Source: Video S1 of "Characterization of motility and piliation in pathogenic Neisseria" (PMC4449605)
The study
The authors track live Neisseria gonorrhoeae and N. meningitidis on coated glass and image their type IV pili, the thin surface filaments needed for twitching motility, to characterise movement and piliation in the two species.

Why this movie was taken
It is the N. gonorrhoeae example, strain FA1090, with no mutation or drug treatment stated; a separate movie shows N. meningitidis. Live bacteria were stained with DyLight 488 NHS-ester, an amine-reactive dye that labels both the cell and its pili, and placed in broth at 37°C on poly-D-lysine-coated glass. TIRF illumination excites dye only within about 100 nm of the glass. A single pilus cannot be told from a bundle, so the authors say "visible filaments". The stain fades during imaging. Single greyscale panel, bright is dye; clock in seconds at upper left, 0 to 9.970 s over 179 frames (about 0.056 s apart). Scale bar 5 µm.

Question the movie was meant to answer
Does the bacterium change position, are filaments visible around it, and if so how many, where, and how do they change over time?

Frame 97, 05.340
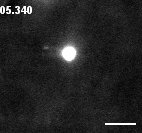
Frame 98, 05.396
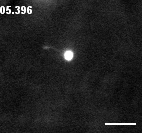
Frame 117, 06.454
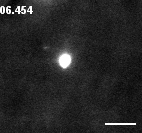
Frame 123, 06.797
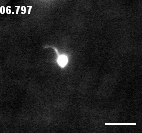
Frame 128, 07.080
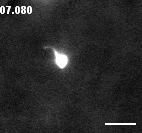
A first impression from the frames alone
Two filaments on one cell behave differently: the short one shortens while the long one only goes slack. Seen: at 5.73-6.12 s the cell closes on a short filament with a nearly fixed tip. The long filament's outer end stays put, and by 6.80 s the long filament is a curved bow with a contour still near 4 µm although its end-to-end distance has fallen to about 3.6 µm. Established: in other work free gonococcal pili retract soon after extension, and retraction runs near 1 µm/s, so about 3 s of retraction should have consumed most of this fibre. Inference: retraction is probably controlled at each pilus, or this fibre is a jammed bundle, a pilus whose base has lost PilT, or one that is no longer connected to a working machine. A non-retracting fibre would be a passive leash rather than a motor.

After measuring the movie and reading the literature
A long pilus pauses, then probably shortens too
In one event on one cell, a gonococcus crept toward the fixed end of a short surface filament while a longer filament bowed and seemed to keep its length for about 1.3 s, but the longer one then also lost traced length, so it looks like a filament that paused, possibly glued along the glass, rather than one that could not retract.

What cannot be tested comes first: this is one event on one cell, the fibre's height and base are not visible, no pilT-mutant movie is supplied, and the other movie is too crowded to trace. Cause is therefore open.

What is seen is that two filaments on the cell behave differently for about a second. A short filament becomes clearly visible at frame 104 on the lower left, its tip near one spot on the glass. The cell closes on that spot at 0.91 µm/s over frames 104-112, but it was already doing so at 0.88 µm/s before the filament was visible. The authors mark this filament as 'a short repetitively retracting filament'.

The long filament's outer end stays put, SD 0.08 µm over 55 frames, and its outer stretch keeps its row, as if stuck to the polylysine glass. Its contour is 4.40 µm at frame 98 and 4.29-4.42 µm at frames 119-122; between them mostly the tip alone is in the illuminated layer. Slack rises from 0.15 to about 0.4-0.5 µm, roughly a tenth of the length. That part of the first reading holds.

'Only goes slack' does not. Over frames 122-130 the contour falls at 0.73±0.09 µm/s, and by frames 151-159 it is about 3.55 µm. I tested the tracer on synthetic bows placed at the real cell positions: constant length gave -0.02 µm/s and a true fall of 0.88 gave 0.87, while the movie gave 0.91 on re-tracing. At matched cell brightness the length still drops from 4.37 to 4.04 µm. The fall is thus not made by the tracer or by the brightening cell. Rolling, or fibre passing under the cell, is not excluded: the fibre later meets the left flank, and the right edge hardly moves after frame 123.

A permanently jammed fibre or passive leash is therefore a poor account. The best reading is ordinary: pili on one gonococcus are out of phase, as known from labelled pili at different stages on the same cell (PMC8914258), and this one paused while held. What is left as new is small: an apparent pause of about 1.3 s in a surface-held, bowed filament, where free pili pause little and a P. aeruginosa model treats bound pili as almost always taut. The authors themselves warn that such movies do not show whether a filament pulls or is relaxed.

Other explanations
1. Fibre stuck along the glass, so that pull cannot straighten it (20% as the whole account). For: polylysine glass; outer stretch keeps its row; bow shape similar over frames 122-126. Against: adhesion alone does not shorten the contour later.
2. Height changes hidden in projection, frames 99-118 (10%). For: shaft mostly outside the TIRF layer. Against: contours agree at both ends of the gap. Untested.
3. Permanently non-retracting fibre: dead base, jammed bundle or no PilT (5%). For: rolling could mimic the later fall. Against: contour falls about 0.3-0.4 µm by frame 130 and about 0.8 µm by 151-159.
4. Shed fibre beside the cell (3%). Against: the visible end swings from about (44,61) to (43,47) over frames 88-96, and the fibre reaches the cell before and after.
5. Different fibres before and after frames 99-118 (2%). Against: one tip position throughout.

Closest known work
PMC8914258 (opened, passages), nearest: labelled gonococcal pili, several per cell 'simultaneously at different stages of elongation and retraction'; retraction 1.25 µm/s; little pausing at 50 ms. Same: pili on one cell out of phase. Differs: it analysed straight radial pili under agar pads. Left as new: one surface-held filament apparently level for about 1.3 s and bowed before it shortens.
PMC4449605 (opened): the source; reports the short retracting filament of this movie, no comparison with the long one.
PMC11125545 (opened, passages; P. aeruginosa model): bound pili almost exclusively taut; cites 135 ms from binding to taut. Differs: species; here a bound filament stays bowed far longer.
PMC11868832 (opened, word search): nothing relevant found.
PMC2292754 (bundled gonococcal pili): could not be opened. PMC4264779 (pilus deformation model): search result only. Skerker and Berg 2001 and Marathe 2014: known as citations, not read.

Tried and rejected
Least-cost tracing on raw intensity cut the inside of the bow; replaced by ridge tracing and halo-normalised refinement, the latter tested on synthetic bows (a first attempt, a check, crashed). Circle-fit cell centres gave missing values and pulled the centre left; not used. Automatic tip detection on the short filament picks the cell's own corner before frame 104 and after 113. The synthetic test shares the cell-centre finder, so it does not test centre bias; the brightness-matched comparison does so only to first order. Passive leash rejected as the main account.

